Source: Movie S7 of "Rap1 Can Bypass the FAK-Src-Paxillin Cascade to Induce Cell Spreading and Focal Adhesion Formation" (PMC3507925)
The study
The authors film human A549-Epac1 lung carcinoma cells settling on fibronectin-coated glass and measure spread area, protrusion, retraction and shape, to test what the small GTPase Rap1 does in cell spreading. The compound 007 is a cAMP analogue that activates Epac1, which in turn activates Rap1.

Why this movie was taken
It is the control siRNA condition with 007, to be compared with cells depleted of Rap1A and Rap1B. Cells expressing GFP-Lifeact (a label for F-actin, shown in greyscale) were treated with scrambled siRNA for 48 hours, detached, and replated on fibronectin with 100 µM 007. Single panel, live epifluorescence, 20× objective, several cells per field. One frame every 5 min; the printed clock runs from 30 to 210 min, approximately the time since plating. Scale bar 10 µm. The movie was identified from its caption and file order; no treatment is printed in the frames.

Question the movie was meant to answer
How do the spread area, shape and edges of control siRNA cells change over time on fibronectin in the presence of 007?

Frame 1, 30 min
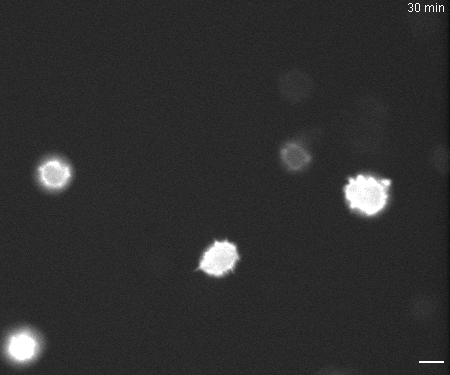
These lung carcinoma cells, just detached and replated, have to rebuild their adhesion to the substrate from nothing. Integrins bind the fibronectin on the glass, link through talin and other adaptors to F-actin, and signal to Rac and Cdc42. Actin polymerisation then pushes the edge outward while myosin II pulls it back, so spread area reflects protrusion against retraction. Here 007 activates Epac1, which loads Rap1 with GTP. In other work, active Rap1 strengthens integrin adhesion and alters actin dynamics. Scrambled siRNA should leave Rap1A and Rap1B in place, so this movie sets the reference for spreading with that pathway switched on.

At 30 min the cells are attaching but have barely spread. Most are compact and roughly 13–18 µm across, and Lifeact outlines a cortical F-actin shell in the dimmer ones, with no broad lamella yet. They are not synchronised: the central cell bears fine, filopodia-like spikes, probably probing the fibronectin, while its brighter neighbour carries blunt knobs that could be blebs or small ruffles. The cell near the lower corner is smooth and hazy, so it probably still sits largely above the focal plane. Brightness differences between cells probably reflect Lifeact expression and focus more than F-actin content.

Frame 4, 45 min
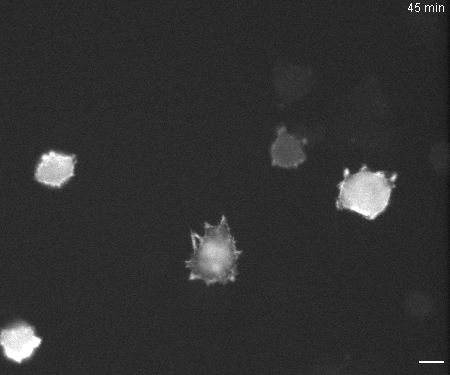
The cells now turn attachment into spreading, with protrusion outpacing retraction, and the central cell leads. It grew from about 16 µm to roughly 23 by 28 µm, spikes included, around a body of about 20 by 25 µm. Its spikes lengthened first, on one side, and by 40 min a thin, dim sheet lay between and behind them. This order suggests that bundled-actin filopodia anchor to fibronectin through integrins, and branched, probably Rac- and Arp2/3-driven actin then fills the gaps. One spike lasted from 35 to 45 min, so it is probably adhered. The cell dims as it flattens because less thickness contributes signal. Its area nearly doubles between 35 and 45 min while its summed Lifeact signal stays almost constant, so the label is thinned out rather than lost.

The brightest neighbour widens more evenly, to about 21 µm, with knobs that change position. In the faint cell rounded knobs appear and vanish within 5–10 min, which fits blebs pushed out by cortical myosin tension, though small ruffles remain possible. The lower-corner cell has sharpened and become angular, supporting the idea that it was still settling.

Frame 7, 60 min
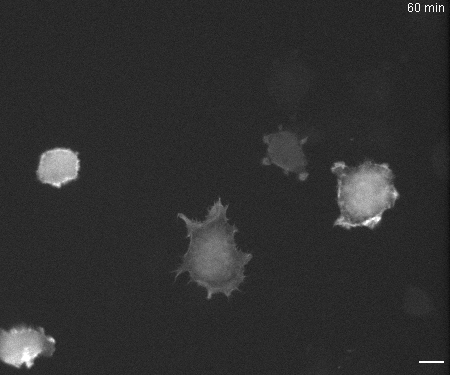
The central cell keeps protrusion ahead of retraction, extending from about 23 by 28 µm to 31 by 40 µm, spikes included. Its upper spike is a thin process at 55 min and a spiky, pointed lobe by 60 min, supporting the idea that actin sheets fill in behind filopodia. The margin between this lobe and the neighbouring arm stays concave, as expected if integrin-anchored points resist actomyosin tension.

The brightest cell dims over its body while F-actin concentrates in marginal ruffles, especially at its corners, probably as branched actin assembles there during flattening. The lower-corner cell pushes out a knob on a narrow neck by 50 min; its tip holds position while a dim sheet with a bright rim fills the gap, so it probably attached.

One knob on the faint cell lasts from 50 to 60 min, weakening my bleb reading, although repeated blebbing could look similar at this sampling. The leftmost cell changes its outline but barely spreads, so the population remains unsynchronised.

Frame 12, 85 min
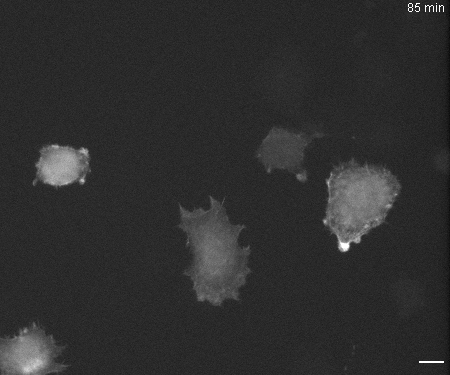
Spreading passes to the slower cells, while the central cell mostly remodels its edge. Its extent changes little (about 29 by 44 µm), but F-actin sheet fills the gap beside its upper-left arm. Its long left spike is lost, and its right arm extends until about 75 min, then withdraws. Protrusion and retraction are thus closer to balance, probably because adhesions and myosin II tension now limit the margin.

The brightest cell spreads most, from about 27 by 27 to 31 by 37 µm, still dimming as it flattens. Bright knobs at its lower edge at 65–70 min give way to a sheet by 75 min, and a new knob then forms further out. These are probably ruffles preceding adhesion, although blebs reclaimed by cortical actin could look similar.

The leftmost cell finally adds corner knobs and a thin margin, widening from 17 to 23 µm; the lower-corner cell becomes spiky. The faint cell's knobs vanish and recur at similar sites, so the 50–60 min persistence was weak evidence against blebbing.

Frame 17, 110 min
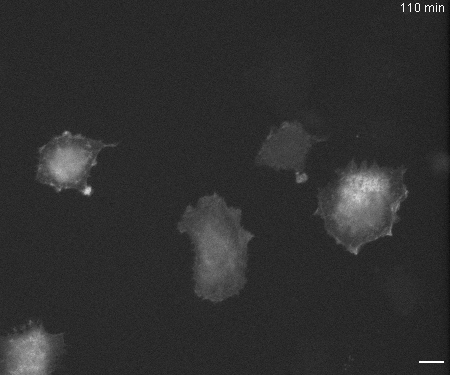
Spreading now splits between cells still gaining ground and a central cell that has settled. The central cell stays about 44 µm long but loses most spikes to a smoother, lobed rim. Branched actin has probably filled between them as edge forces balanced.

The brightest cell widens from about 31 to 38 µm without lengthening. Its knobs are brief: the lower one is replaced by a pointed sheet by 90 min, and two new ones become sharp corners by 95 min. This supports protrusions that anchor the margin, without separating ruffles from blebs. At 105 min F-actin brightens over its body around two dark holes, then forms a granular patch to one side by 110 min. The cell's spread area does not fall and its summed Lifeact signal is unchanged, so actin has probably been redistributed, as in a dorsal ruffle and perhaps with macropinocytosis. Local doming of the cell remains possible; a field-wide focus shift is unlikely because the neighbouring cells do not change.

The leftmost cell grows by nearly half in area, from about 23 by 17 to 27 by 32 µm with its process; its corner knob gives way to that thin process, probably anchored at its tip. The faint cell barely enlarges, and its knobs shift between corners, still favouring blebbing.

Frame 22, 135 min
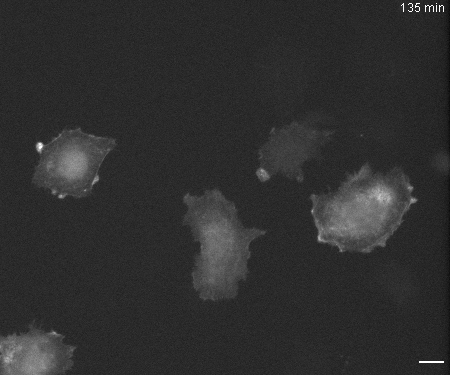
The slower cells now convert anchored protrusions into lamella, while the central cell mostly reshapes. The leftmost cell, about 28 by 33 µm, fills the flanks of its thin process with sheet and its body dims. The process tip stays within about 2 µm of one site throughout, supporting my guess that it was anchored.

The faint cell's lower knob lasts through 115 min; the margin then tapers to that site by 120 min, and another knob arises at a different corner. This weakens my blebbing reading in favour of F-actin-rich protrusions that can guide the edge, though blebs remain possible. Intense knobs on the leftmost and lower-corner cells at 125 min vanish within 5 min.

The brightest cell lengthens slightly, to about 43 µm, as its pointed lower end becomes an arc rimmed with F-actin, probably bundles under myosin tension. Its granular patch disperses by 115 min, but weaker patches come and go over the body and another granular one stands out by 135 min, so actin over the body is recurrently remodelled. The central cell extends its right arm about 5 µm while the upper-left margin withdraws, so turnover continues with little net growth.

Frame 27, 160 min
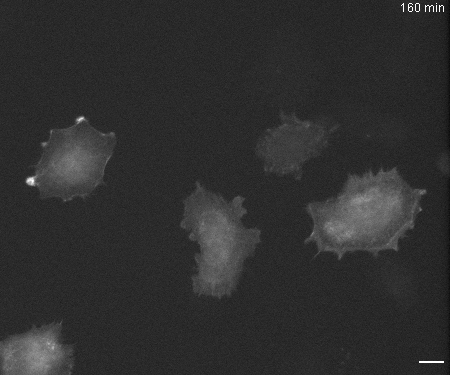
The cells now spread mainly by short bursts of edge actin that leave behind anchored corners. The leftmost and brightest cells gain similar area, roughly 120–140 µm² each, which is about a fifth of the smaller leftmost cell but little more than a tenth of the brightest. The brightest cell goes from about 43 by 36 to 48 by 37 µm, spikes included. F-actin-rimmed concave arcs between its spikes fit myosin tension pulling against adhesions, while fluctuating patches over its body suggest continued dorsal actin turnover.

The leftmost cell forms a knob at its upper edge by 145 min; by 150 min a pointed corner occupies that site, and it persists through 160 min with a new bright tip. An intense patch at its lower edge lasts only one frame. In the lower-corner cell, an F-actin-dense band at 140 min gives way to two curved crests, then another band at 150 min, gone by 155 min. Their breadth and folded form favour ruffles over blebs there.

The faint cell carries a knob at a new site at 140 min, which by 145 min is a broad, folded F-actin mass and is gone by 150 min; a smaller one appears elsewhere at 155 min. By 160 min it has only a thin, ragged margin, probably as it flattens. The folded form again favours ruffles. The central cell broadens its right arm and adds a new lobe by 160 min, but its overall extent barely changes.

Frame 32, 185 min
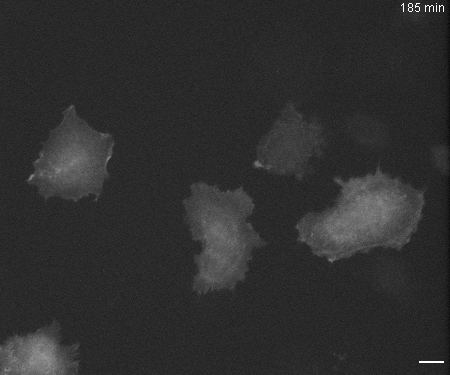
The cells are now mostly reshaping, with spread edges held at anchored corners while short actin bursts push out selected sites. The leftmost cell gives the clearest sequence. Its upper knob is gone by 165 min but the corner stays; F-actin flares there again at 175 min, advances by 180 min, and leaves a tapered point by 185 min. The cell gains about 4 µm in length, with little change in width. Repeated bursts at one corner suggest that adhesions there, probably with local Rac activity, favour renewed protrusion. Other knobs last only 5–10 min. Granular F-actin appears inside the left margin after its knob disappears, perhaps a ruffle folding back over the cell.

The brightest cell extends its left end as a rounded lobe, reaching about 52 µm, and replaces most lower spikes with a smoother arc lined with F-actin, probably bundles under myosin tension. The central cell fills the notch in its upper edge with little net growth. The faint cell lengthens upward as its right spike withdraws, and a lower-left knob returns.

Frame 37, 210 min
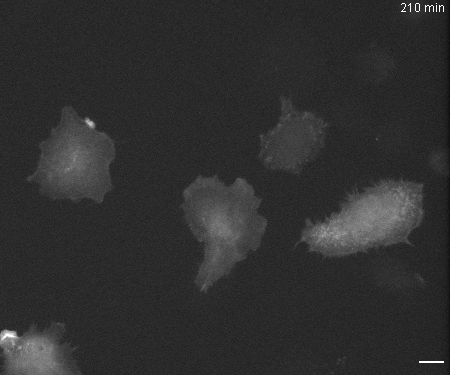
Net spreading has now ended, and retraction wins in one cell while the others mainly reshape. The brightest cell draws in its long sides: its area falls from about 1,200 to 1,010 µm² and its short axis from about 31 to 25 µm, while its ends hold near 50 µm apart. Its smooth lower arc is lost and its body turns brighter and granular by 210 min. The summed Lifeact signal hardly changes, so the same label is packed into a narrower, probably thicker cell. Myosin contraction against anchored ends would do this, though the movie does not report myosin.

The central cell keeps its area, but its lower end narrows near the tip from about 17 to 8 µm and becomes a tapered tail while lobes broaden at the opposite end. This looks like early polarisation, probably with myosin II drawing in the tail's sides and branched actin widening the front. Its centre shifts about 4 µm toward the lobes but the tail tip stays in place, so this is redistribution and not yet migration.

The lower-corner cell throws up an intense, folded F-actin ruffle at 195 min, and by 200 min a dim, spiky sheet occupies that site; another ruffle follows further along the edge. The leftmost cell's bursts move between sites and most last one frame. One at 205 min is an F-actin ring around a dark centre, which could be a macropinocytic cup or an actin-coated bleb. Its right margin rounds outward. The faint cell keeps a narrow upper process as the flanks withdraw, probably because its tip is anchored.

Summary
Spreading cells enlarge when integrin adhesion and actin polymerisation outpace myosin-driven retraction. 007 should keep Rap1 active through Epac1 here, but the movie shows only F-actin. At 30 min the cells were compact, about 13–18 µm across, with cortical F-actin, spikes or knobs. The central cell spread first, reaching about 31 by 40 µm by 60 min as sheets formed between its spikes. It then changed little in length while its rim smoothed by 110 min. The leftmost cell lagged and gained most between 85 and 160 min, converting thin processes and knobs into corners and lamella. The brightest cell kept lengthening, to about 52 µm by 185 min, then narrowed and lost about 16% of its area by 210 min. As cells flattened they dimmed, but once spread their summed Lifeact signal stayed nearly constant, so label was spread out and not lost. Concave, F-actin-lined arcs between corners suggest myosin tension pulling against adhesions. Actin bursts lasting one or two frames continued on several cells after growth slowed, and the central cell ended with a tapered tail.

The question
Control cells with 007 flatten and enlarge about three- to fivefold in area: the central cell from about 180 to 990 µm², the leftmost from about 200 to 875, the faint one from about 165 to 500, and the brightest from about 255 to a peak near 1,200, then 1,010. The rise is fast but unsynchronised, then slows: the central cell gains only about 20% after 85 min, and the leftmost about 12% after 160 min. Shapes go from round to spiky or angular, then to lobed or elongated. Edges protrude and retract throughout, with net protrusion early, near balance late, and net retraction of the brightest cell at the end. The movie answers this partly: the trends are clear, but few cells are visible, one is cut by the field edge, and 5-min sampling misses fast edge motion. It cannot show Rap1's contribution without the depleted and no-007 cells.

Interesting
1. Protrusions recur at fixed sites. The leftmost cell's upper corner flared at 145–160 and 175–180 min, leaving a point by 185 min. Adhesions may bias local Rac activity; in fibroblasts, filopodial adhesions matured only where the nearby lamellipodium cycled between protrusion and retraction (PMC4167701). The recurrence is clear; the cause is a guess. Image paxillin and a Rac biosensor together every few seconds, then inhibit Arp2/3.

2. Actin over the brightest cell's body is recurrently remodelled: bright around two dark holes at 105 min, granular at 110, in weaker patches at 120–160 and granular again by 210 min. An F-actin ring also marked the leftmost cell's edge at 205 min. These could be dorsal ruffles or macropinocytic cups; circular dorsal ruffles are known to expand as rings, then contract and collapse (PMC5481797). Confidence is low: 5-min sampling cannot show that sequence, the ring could be a bleb, and the late granularity coincides with the cell narrowing. Test with fast confocal stacks, a membrane marker and fluorescent dextran uptake.

3. The central cell formed a narrow tail opposite broad lobes by 210 min, despite uniform fibronectin. Its centre shifted about 4 µm toward the lobes in the last 25 min while the tail tip stayed put. This may be spontaneous polarisation. The shape change is clear; polarity is only probable. Film longer, track displacement and myosin II, and inhibit ROCK to see whether the tail still forms.

